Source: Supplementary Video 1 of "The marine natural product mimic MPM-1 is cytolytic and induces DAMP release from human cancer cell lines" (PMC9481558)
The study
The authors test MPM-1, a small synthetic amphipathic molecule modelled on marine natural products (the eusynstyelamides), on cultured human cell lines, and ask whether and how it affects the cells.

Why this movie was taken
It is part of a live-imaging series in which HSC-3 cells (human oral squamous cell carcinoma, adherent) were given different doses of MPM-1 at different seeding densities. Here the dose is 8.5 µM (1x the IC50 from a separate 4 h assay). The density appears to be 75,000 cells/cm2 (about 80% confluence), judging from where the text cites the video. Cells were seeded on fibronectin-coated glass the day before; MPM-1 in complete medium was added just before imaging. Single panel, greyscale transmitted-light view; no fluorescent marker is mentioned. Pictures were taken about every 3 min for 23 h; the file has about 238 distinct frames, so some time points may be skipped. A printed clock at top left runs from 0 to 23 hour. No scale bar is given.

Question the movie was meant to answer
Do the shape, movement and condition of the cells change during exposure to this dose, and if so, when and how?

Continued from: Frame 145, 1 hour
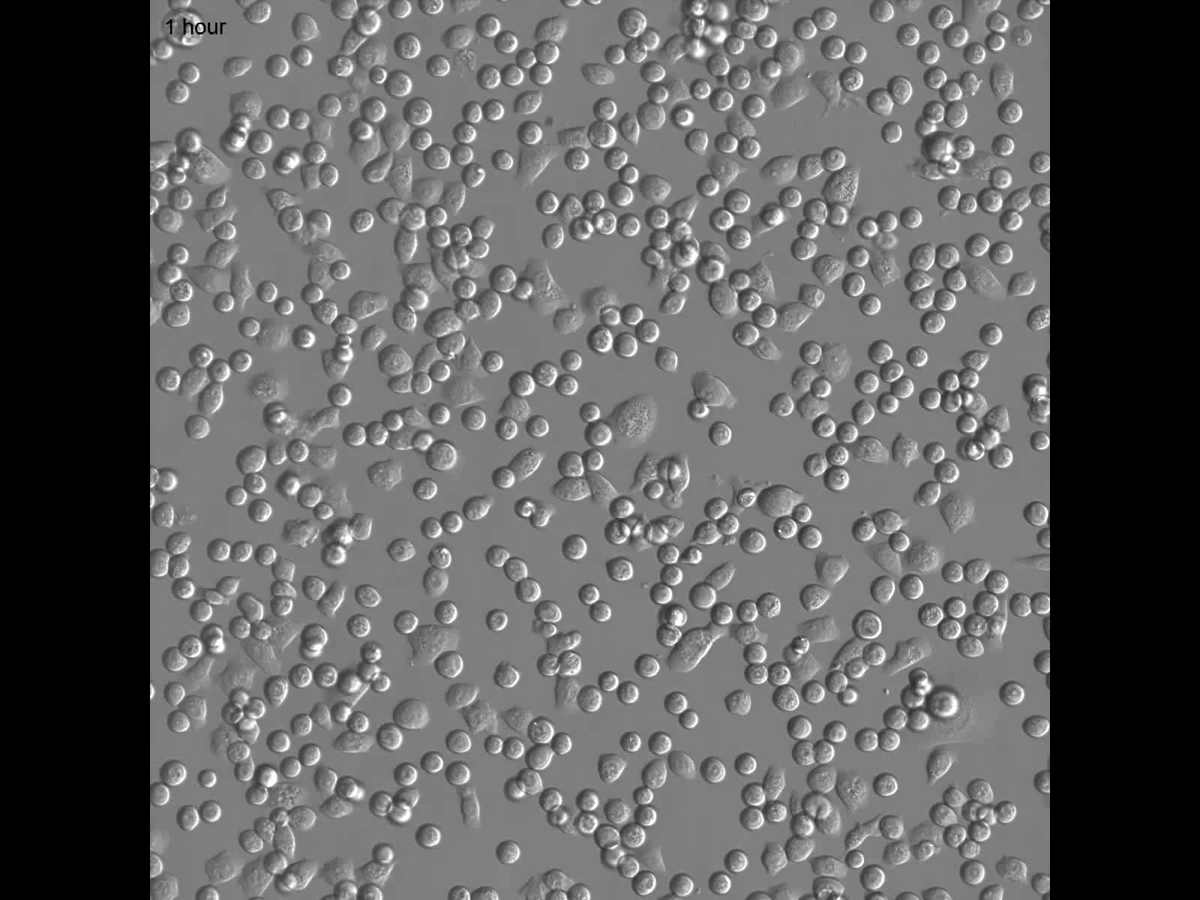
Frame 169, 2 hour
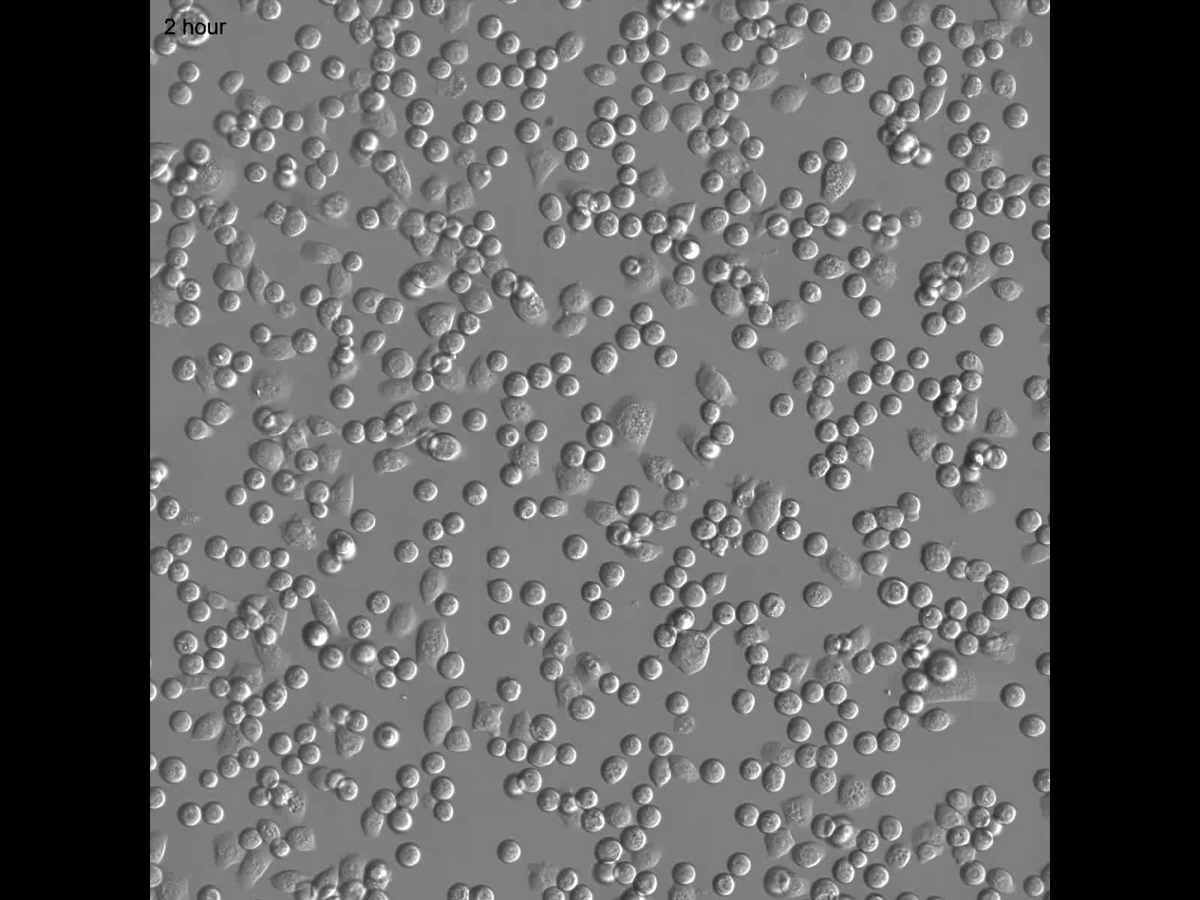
Most HSC-3 cells are stuck in the rounded state: small spheres slide, regroup into chains or come to sit against flat cells, yet few spread, so they probably keep neighbour contacts and weak attachments without forming strong integrin adhesions. Some of this movement could be passive, as active neighbours pull on them.

A flatter minority still remodels. A fan-shaped cell beside a small sphere narrows into a cornered spindle, then into a smoother tapered body. A long, plump cell gathers into a teardrop but stays tied to its rounded neighbour by a narrow neck, consistent with contraction against a persistent contact. The large granular cell keeps its thin skirt, so granularity alone does not predict collapse.

The clearest loss is an isolated branched cell, which quickly becomes ragged fragments that later disappear. It may have died, or torn loose and left adhesive remnants. Most other outlines remain sharp, so individual loss, not mass lysis, is visible; whether MPM-1 caused it is unproven.

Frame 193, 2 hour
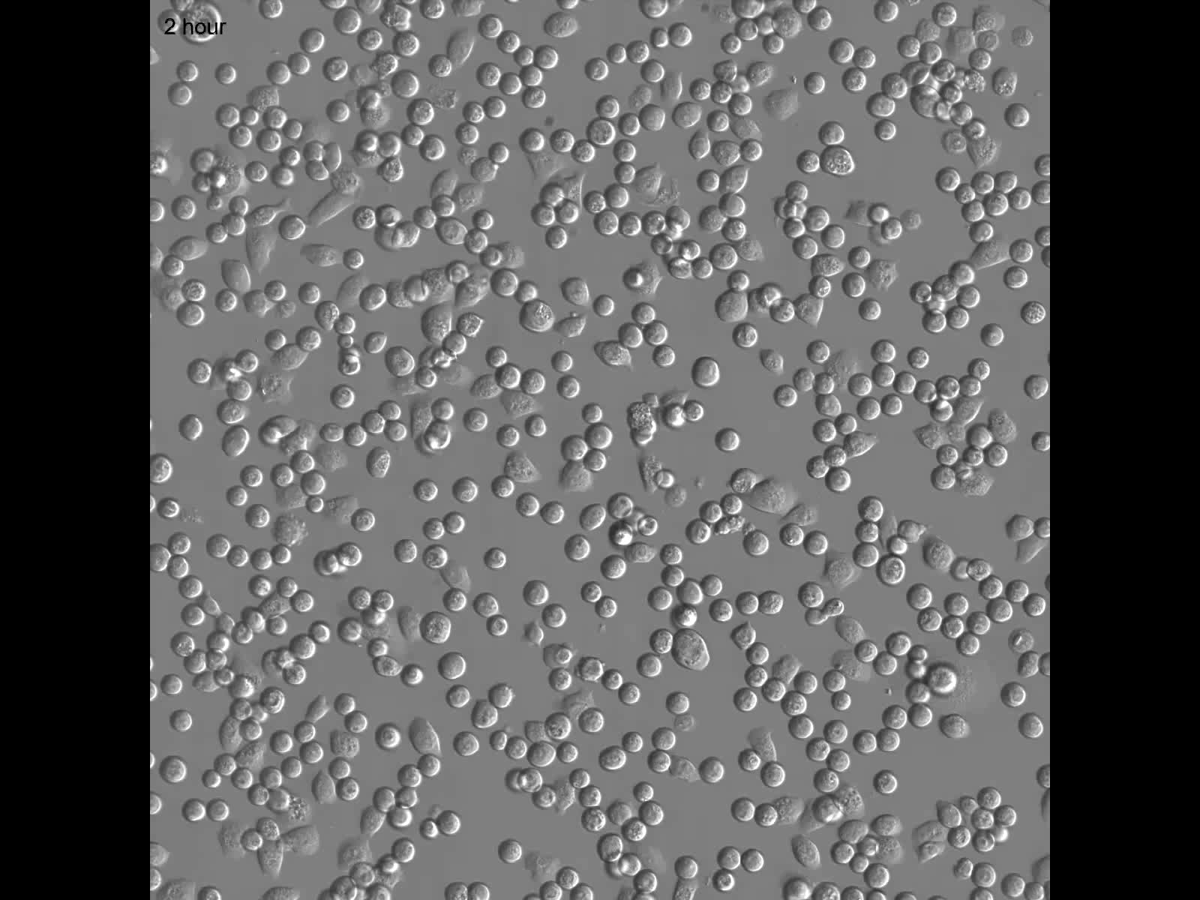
Adhesion is now failing abruptly in some of the larger HSC-3 cells. The big granular cell holds its thin skirt for most of the interval, then collapses late into a small, dark, beaded body. This shows that its earlier stability was only temporary, though one cell cannot establish that granularity predicts collapse. Its sudden shrinkage and rough surface suggest actomyosin contraction with blebbing, perhaps apoptosis; forceful retraction or membrane damage is also possible. Nearby, a tapered cell stays stretched until late, then becomes a smooth, rounded block, so it could be detaching or entering mitosis. The plump cell tied to its neighbour loses its narrow neck early and remains a smooth oval, as if that contact or tail released.

The failure is still selective: a round cell flattens into a pointed oval with a visible nucleus, and long spindles lie among flat cells elsewhere, so integrin grip and actin protrusion still work there. Most small spheres remain intact and poorly spread.

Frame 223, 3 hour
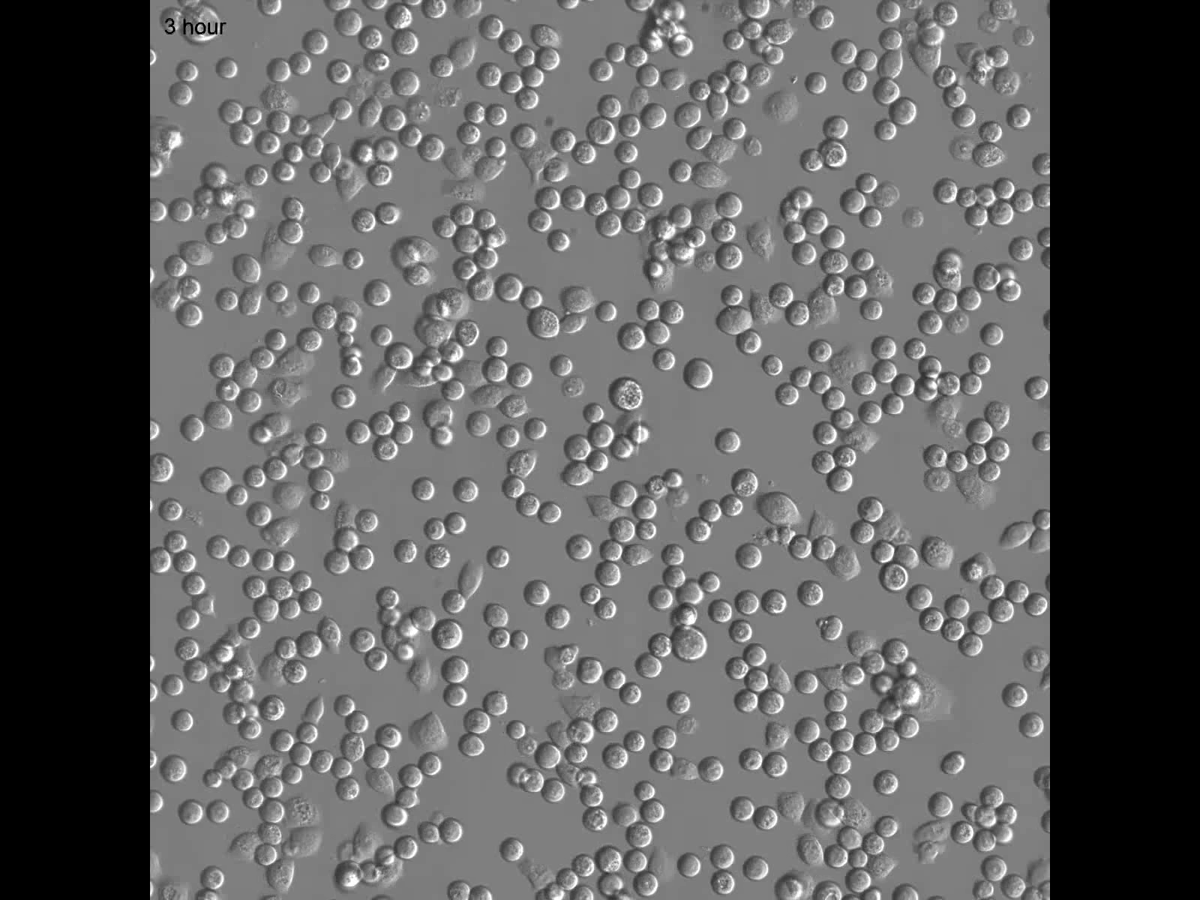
A few HSC-3 cells now look as if they are dying by lysis, while most rounded cells keep their contents. In the sparse centre, one of two adjoining small spheres stays steep-edged until late, then abruptly turns pale and grainy with almost no widening. Refractive contrast depends largely on concentrated cytoplasm, so this fits leakage through a failed membrane better than spreading; MPM-1 could act directly there, or after internal damage. A few similar pale, round bodies lie elsewhere, some already present earlier.

The beaded body noted before becomes a large, coarsely vacuolated sphere and draws away from its neighbours. That fits water entry or swollen endolysosomes, and weakens the suggestion of apoptotic shrinkage. Nearby, a granular, tapered cell quickly rounds and joins a four-cell cluster. Bright clusters look increasingly piled up, so cell–cell contacts probably outlast grip on fibronectin. Yet another flat cell broadens against a large round neighbour, and spindles persist, so adhesion and actin still work in a minority.

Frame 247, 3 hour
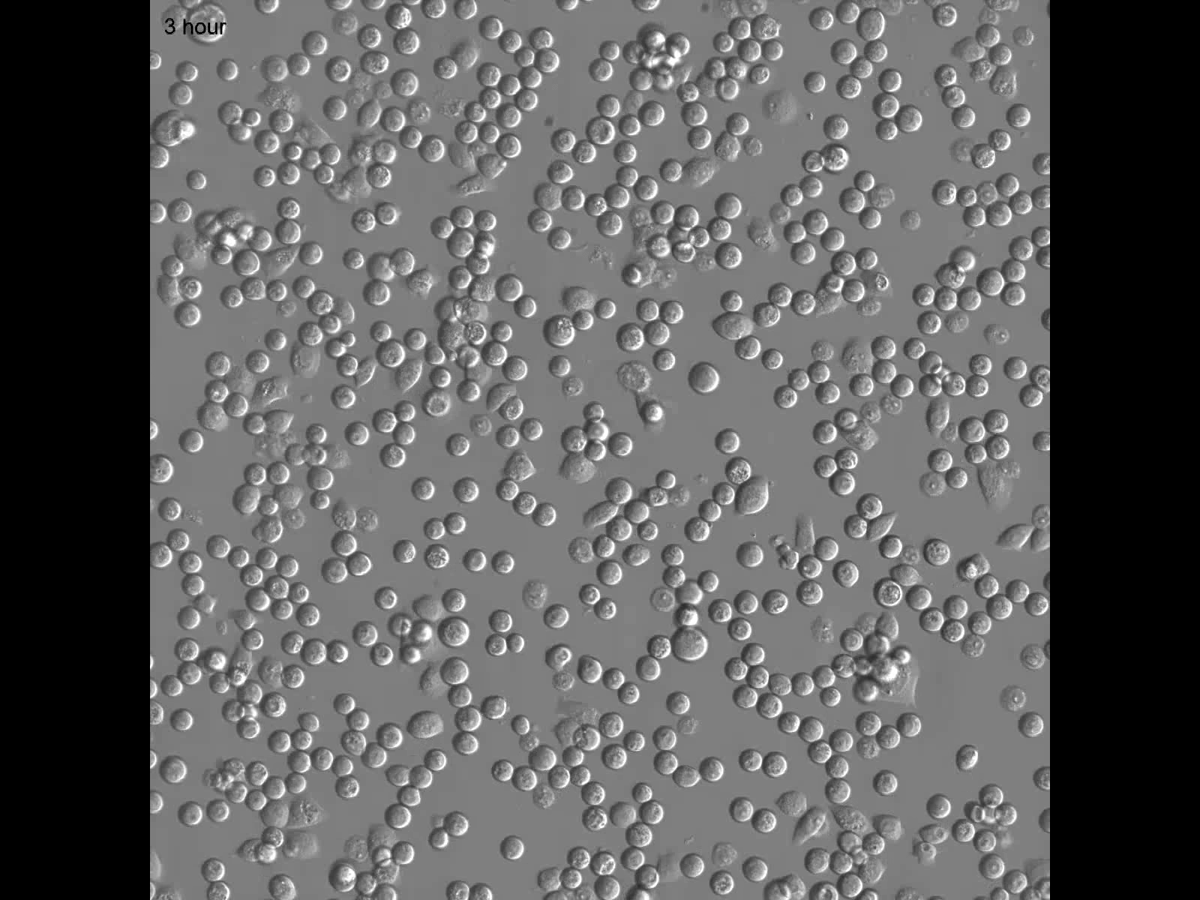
Lysis is now picking off more HSC-3 cells one at a time, though most rounded cells still hold their contents. The coarsely vacuolated sphere loses its steep edge early in the interval, becoming a slightly wider, pale, grainy disc that does not recover. This fits swelling followed by membrane rupture, and it further weakens apoptotic shrinkage for that cell. Several isolated small spheres also turn pale almost in place, without spreading fringes, so they have probably leaked too. MPM-1 could be breaching the plasma membrane directly, or rupture could follow lysosomal or mitochondrial damage.

Vacuoles do not fix the timing: another granular sphere beside two flatter cells stays steep-edged, as does the large smooth one. Ragged strands appear early beside a piled-up cluster and remain, probably membrane or adhesive remnants. Meanwhile, a flat cell draws into a slim spindle and others stay spread, so adhesion and actin still work in a minority.

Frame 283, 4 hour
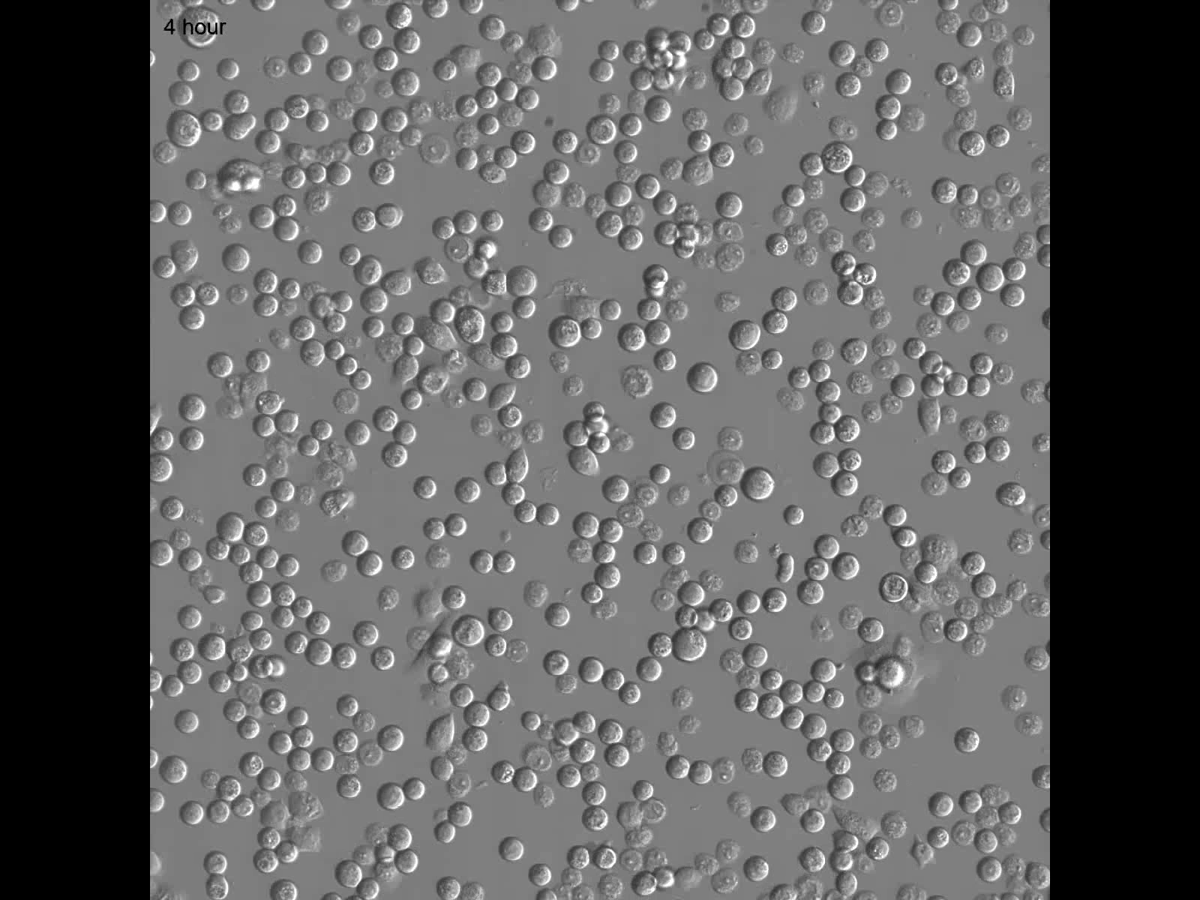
Lysis has become widespread: pale, grainy cell ghosts now make up a sizeable minority of the HSC-3 population, so "one at a time" no longer describes it. They build up slowly at first, then faster towards the end of the interval. Several neighbours in the same patch go pale, yet intact spheres persist right beside others, so cells seem to differ in when their membranes give way.

Most small spheres lose their steep edges in place at nearly the same width, consistent with cytoplasm leaking through a failed membrane. A few large granular spheres instead become wider discs, probably swelling as they rupture. Many ghosts keep a central nuclear outline or dot and do not fragment, which fits necrotic lysis better than classical apoptosis. Direct membrane attack by MPM-1 and rupture secondary to organelle damage both remain possible.

The spread minority is shrinking too: two large oval cells round into smooth spheres, although a few spindles hold on. The large smooth sphere and some granular ones remain steep-edged.

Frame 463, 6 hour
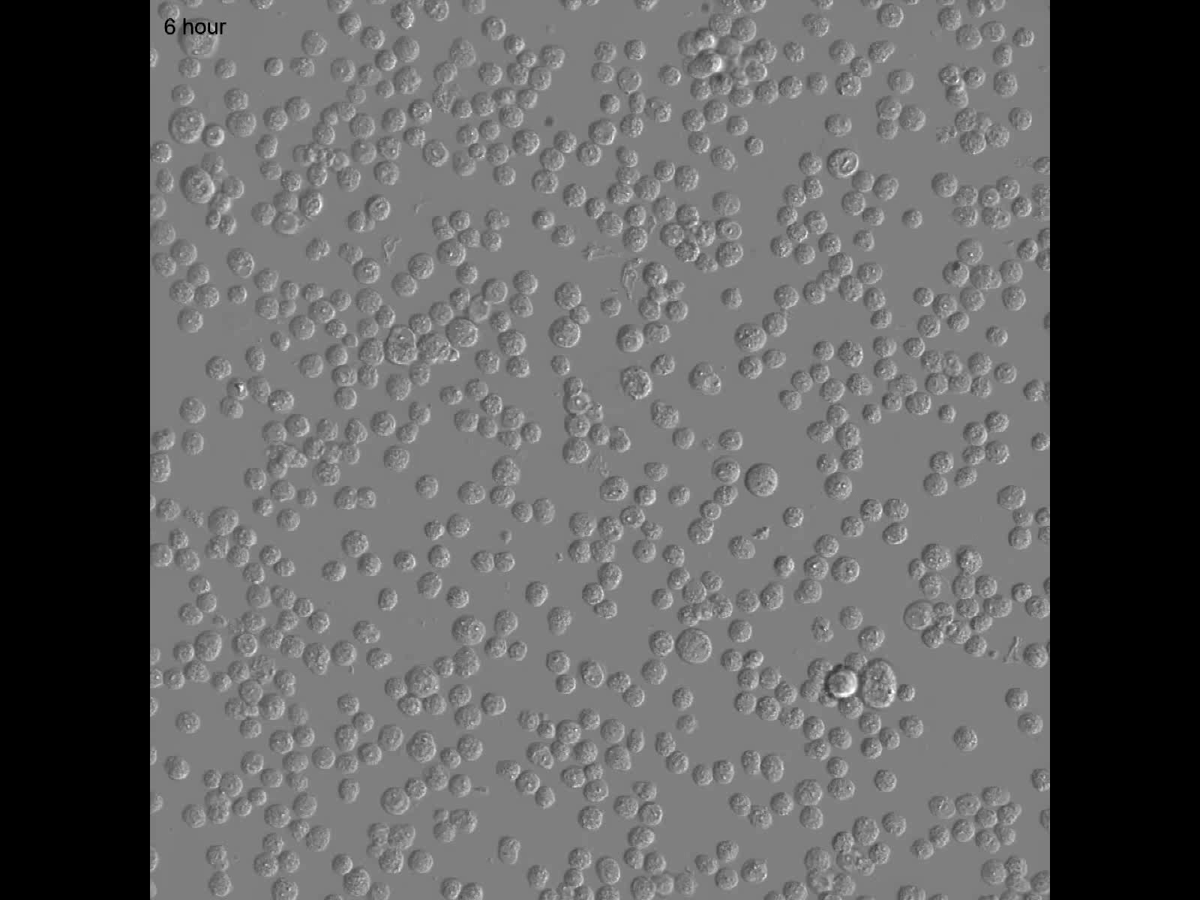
Nearly the whole HSC-3 population has now lysed, so the cells that outlasted their neighbours were slower to fail rather than resistant. Half the cells are pale about a third of the way through clock hour 4, and more than nine in ten by the start of hour 5. Each cell fails far faster than the population: most go from steep-edged sphere to pale, grainy ghost between one picture and the next, about 6 minutes apart. The stragglers follow, including the large smooth sphere and two adjoining large spheres that rupture one after the other. The last spread cells round up before paling, so loss of adhesion precedes leakage there.

Cells touching several neighbours lyse no later than isolated ones, so contact gives no visible protection. The ghosts keep their outlines, often with a nuclear dot, further favouring necrosis over apoptotic fragmentation. Hours of delay followed by a steep wave suggest a damage threshold, perhaps slow MPM-1 accumulation or lysosomal or mitochondrial failure; immediate detergent-like lysis fits less well. Contents released from dead neighbours might also contribute. A 4 h IC50 evidently need not spare half the cells over longer exposure. Only a few refractile bodies remain in clusters, and their viability is uncertain.

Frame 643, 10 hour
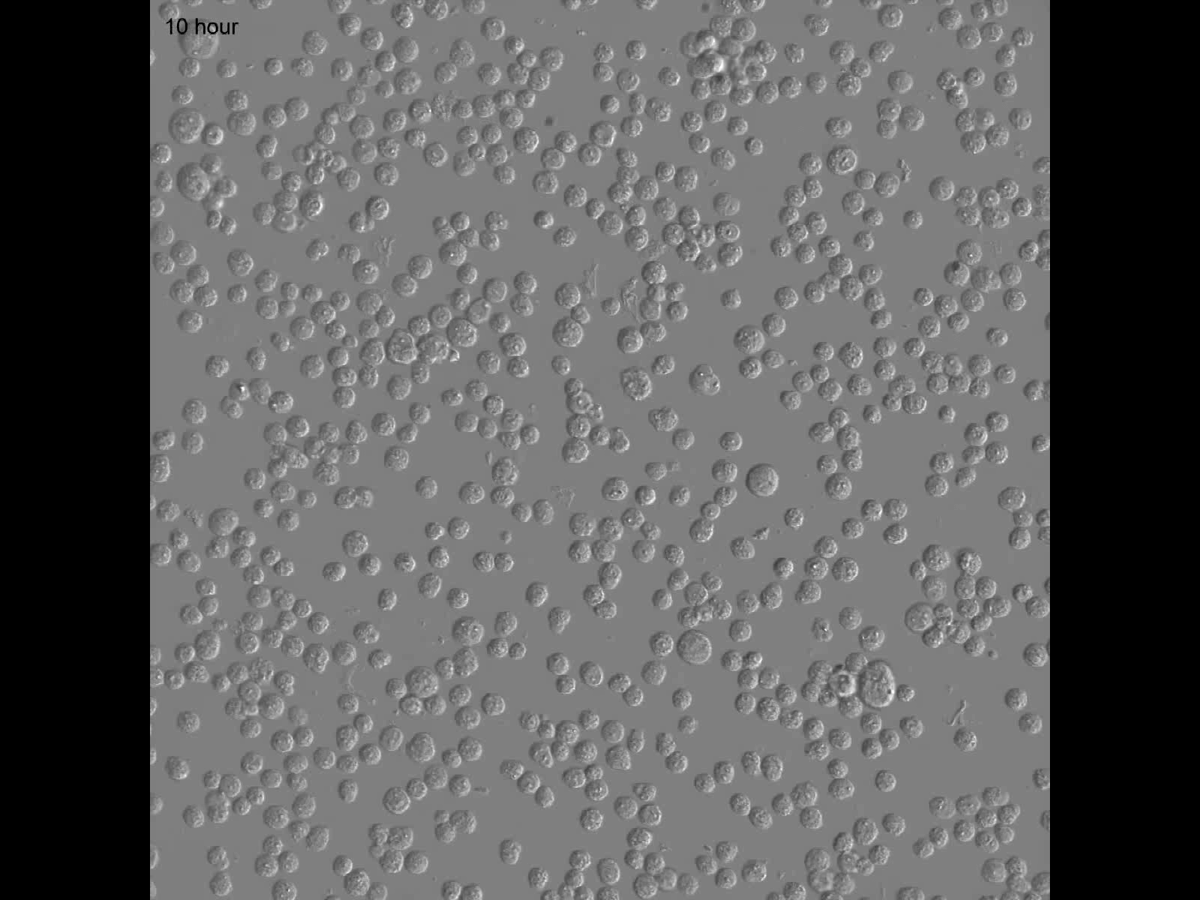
The HSC-3 population is now essentially dead: over these four hours almost no cell crawls, spreads, divides or regains an intact outline, so the loss of contents looks irreversible. The clearest remaining failure is one straggler. The brightest sphere, pressed against a large granular ghost, keeps its refractive edge through clock hour 7, then loses much of its contrast at the start of hour 8 within about 10–15 minutes, leaving a grainy body with a central dot and a bright rim. A cell that late may have taken up less MPM-1, or been slower to reach its breaking point. The piled-up cluster stays bright, so its thick, stacked bodies have not visibly changed and their condition cannot be read.

The ghosts keep their positions and grain but slowly contract, by about 2–3% in diameter, as their relief sharpens slightly. The insoluble cytoskeleton and nucleus probably hold the shape after soluble cytoplasm has leaked out and are beginning to compact. Their persistence without fragmentation still favours necrosis, but cannot distinguish direct membrane attack from rupture after organelle damage.

Loose strands shift between static ghosts, most likely drifting debris rather than living processes.

